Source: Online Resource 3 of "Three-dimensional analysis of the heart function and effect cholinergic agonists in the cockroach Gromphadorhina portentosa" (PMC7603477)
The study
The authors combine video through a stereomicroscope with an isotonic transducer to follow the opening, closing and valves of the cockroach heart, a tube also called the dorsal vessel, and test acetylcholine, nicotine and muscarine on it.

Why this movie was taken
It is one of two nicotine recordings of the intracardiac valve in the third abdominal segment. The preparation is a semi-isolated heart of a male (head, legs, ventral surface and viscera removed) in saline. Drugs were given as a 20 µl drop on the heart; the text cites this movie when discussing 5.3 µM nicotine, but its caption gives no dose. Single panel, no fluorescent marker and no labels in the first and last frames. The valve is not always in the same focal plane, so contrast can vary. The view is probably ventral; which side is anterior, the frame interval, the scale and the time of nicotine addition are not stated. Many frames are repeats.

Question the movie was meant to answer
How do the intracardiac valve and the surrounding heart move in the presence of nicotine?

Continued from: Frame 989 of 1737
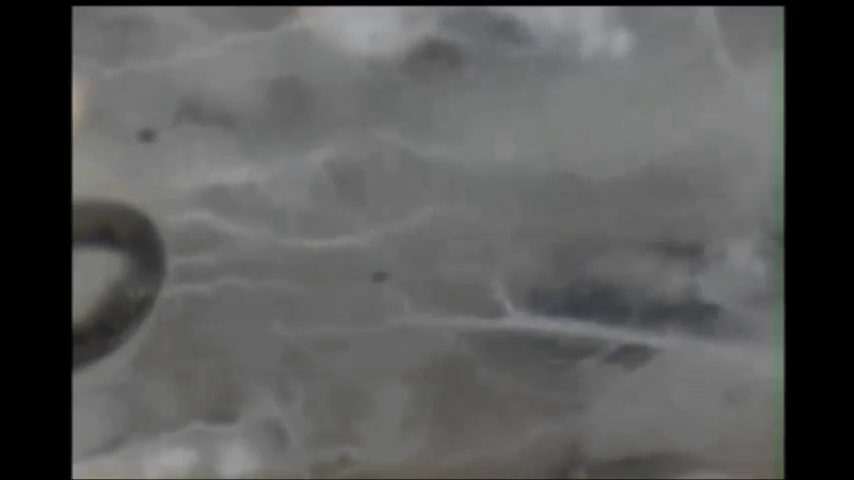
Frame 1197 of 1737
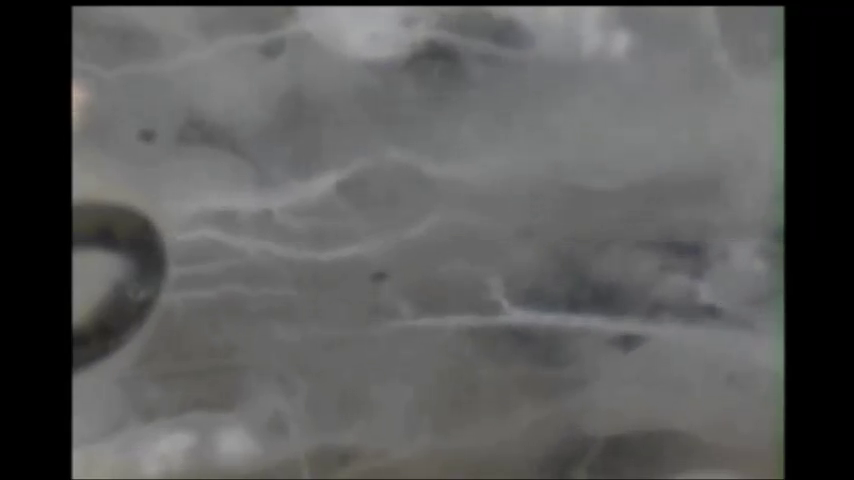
The heart beats fast and shallowly under nicotine. About ten beats pass here at roughly 20 to 21 frames each, a quarter to a third faster than the control, and in none does the valve region close. The pocket narrows only to a little under 60% of its widest area, the long strand swings about half as far as in the control, and the opposite end hardly darkens. The wall is therefore neither arrested nor locked. Excitation of cardiac neurons or pacemaking muscle could drive the extra beats, while incomplete closure suggests that each one moves less haemolymph, although no flow is seen.

One slower change outlasts the beat: a border strand at the opposite end grows more distinct and extends toward the valve, enclosing a darker patch. Nicotine could be altering wall tone or stretch, but strands near the pale lobes sharpen too, so changing focus or clearing saline is likelier. A pale body drifting steadily beside the vessel toward the valve end probably follows saline movement, not heart output.

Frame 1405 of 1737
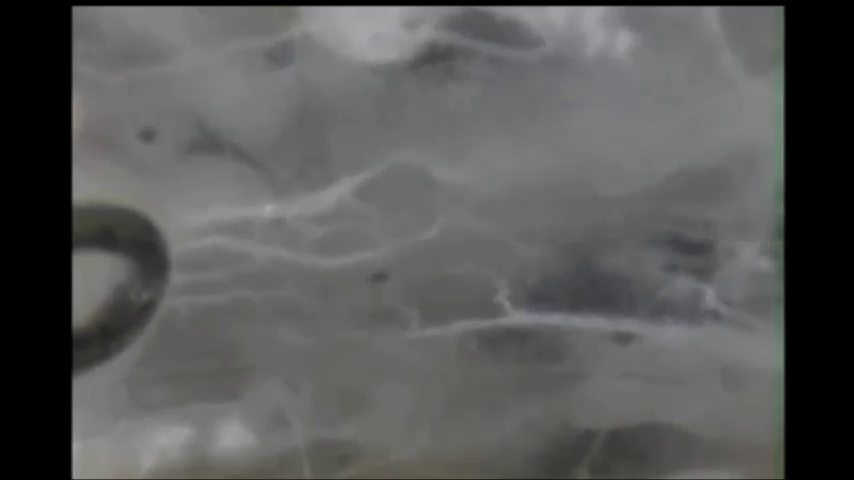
The heart reaches its fastest beat under nicotine, about 19.4 frames, roughly a third faster than in the control. Its valve region still never closes, but it starts to narrow further: from a little over half of its widest area at the start to about 40% by the end, with the first noticeably deeper beat near frame 1350. Contraction is therefore beginning to strengthen while the rate stays high.

When the pocket is broad, the long strand arches and its branch stands upright; when it is narrow, the strand is straighter and the branch leans. The strand's resting position also creeps toward the pocket, by about a quarter of a control beat's swing, while the fat body does not move. This could be a slow change in wall tone or in the pull of the suspension, but tissue near the pale lobes shifts slightly too, so passive settling is possible.

The faster rhythm fits nicotinic excitation of cardiac neurons or pacemaking muscle. The border strand at the opposite end remains distinct and sharpens when the pocket is broad, so wall position contributes to its visibility as well as focus.

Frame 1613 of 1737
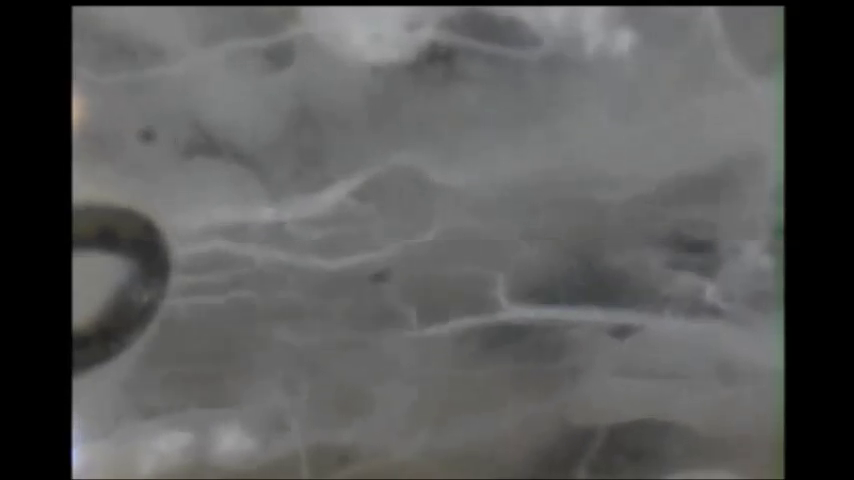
The heart keeps its fast beat under nicotine, about 19.5 frames, but its contractions now differ in depth. Some beats narrow the pocket only to about 40% of its widest area, while others shrink it to 30% or less. In places deep and shallow beats alternate, most clearly toward the end of this interval, where the deepest one, at about frame 1600, nearly closes the pocket. A fast-driven heart can alternate in this way when muscle has not fully recovered between beats, or when filling differs from beat to beat; this movie cannot separate these.

The dark-rimmed body and fat-body lobe hold their positions, so this is local wall movement. With the deepest beat the opposite end darkens faintly near the pale lobes, as it did when the valve region closed fully. The strengthening could mean that nicotine is being diluted or that its receptors are desensitising. By the current frame the pocket has broadened again beneath an arched strand, which is recoil after an ordinary beat. Neither arrest nor sustained contracture is present.

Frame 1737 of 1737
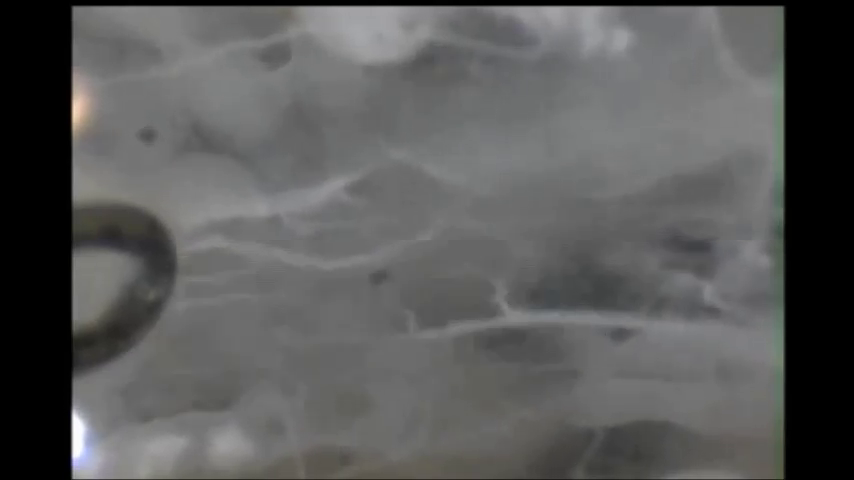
The heart regains full closure of its valve region while still beating faster than the control. Deep and shallow beats alternate: two deep ones, near frames 1681 and 1723, make the pocket disappear for about 12 and 15 frames, at least as long as in the control, while the beat between them only narrows it. In the last full closure the opposite end darkens strongly again, so the reciprocity lost earlier returns together with closure. The final frame catches the pocket just reopened beneath the arched strand, and it is not a pause.

The beat interval lengthens to about 20.5 frames from its shortest value of 19.4, still well below the control's 26. Partial recovery of both depth and rate would fit nicotine being diluted from the drop into the saline, or receptors desensitising. The persisting alternation suggests that muscle or filling does not fully recover after each strong beat. Fatigue alone would not readily explain stronger closure.

The dark-rimmed body creeps slowly inward without following the beat, so it reports drift of the preparation or saline, not heart output.

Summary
The cockroach heart is a muscular tube. Muscle shortening narrows it, and elastic and alary-muscle recoil probably reopen it while flaps limit backflow. It beats without the head, so heart muscle and any surviving cardiac neurons sustain the rhythm. In the section titled "Control" (frames 93–569), a dark pocket near the valve closes 18 times, about every 26 frames, while the opposite end darkens; only the last closure is brief and slightly incomplete.

After the "Nicotine effects" title, the heart is still beating when an out-of-focus veil, probably a pipette delivering nicotine, crosses it (about 693–745). Full closures continue at about 24 frames per beat, but the shut phase shrinks from about 12 frames to 3, and closure stops after frame 880. The heart then beats fast and shallowly: the interval falls to about 19.4 frames by 1250–1550, the pocket at first keeps over half its area, and the opposite end hardly darkens. From about 1350 closure deepens, with strong and weak beats often alternating. Complete closure returns near 1681 and 1723, when the interval is about 20.5 frames.

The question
Largely answered for wall movement. With nicotine the heart does not arrest or go into contracture. It speeds up by roughly a third over the control, loses full closure of the valve region for nearly 40 beats, then partly recovers. Part of the rate change may precede the drug, since the single clear cycle before the veil already took about 24 frames. The interval is in frames because the frame rate is not stated, but its steady shortening within the nicotine recording cannot come from the cut. There is no saline-drop control. In the authors' other nicotine recording the beat stays near 52 to 53 frames, so the speeding is not general; in their acetylcholine recording it shortens from about 21 to 15 frames. The flaps were never clearly resolved. In fly larvae the valve opens in systole and shuts in diastole (PMC11925464), so pocket closure here cannot simply be equated with systole, and flow direction remains unanswered.

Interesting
1. The valve side and opposite end darken reciprocally in the control, and this is lost and regained together with closure under nicotine (about 900 and 1723). I am confident of the pattern, less of its cause: alternate filling, a travelling contraction or beat-linked tilt. Particles in the haemolymph and simultaneous wall-diameter traces at both ends would separate these.

2. Rate and depth change in opposite directions: as the beat shortens from about 24 to 19 frames, closure fails. Less time per beat, weaker contraction or altered tone could each cause this. Pacing an untreated heart at the nicotine rate would show whether speed alone prevents closure.

3. During recovery, deep and shallow beats often alternate, most clearly from about 1560 to the end. Incomplete recovery of the muscle or uneven filling could produce this. I am fairly sure of the alternation and unsure of its cause or link to the drug. Compare saline-drop and mecamylamine controls, record cardiac neurons with the wall, and test whether washout restores even beats.

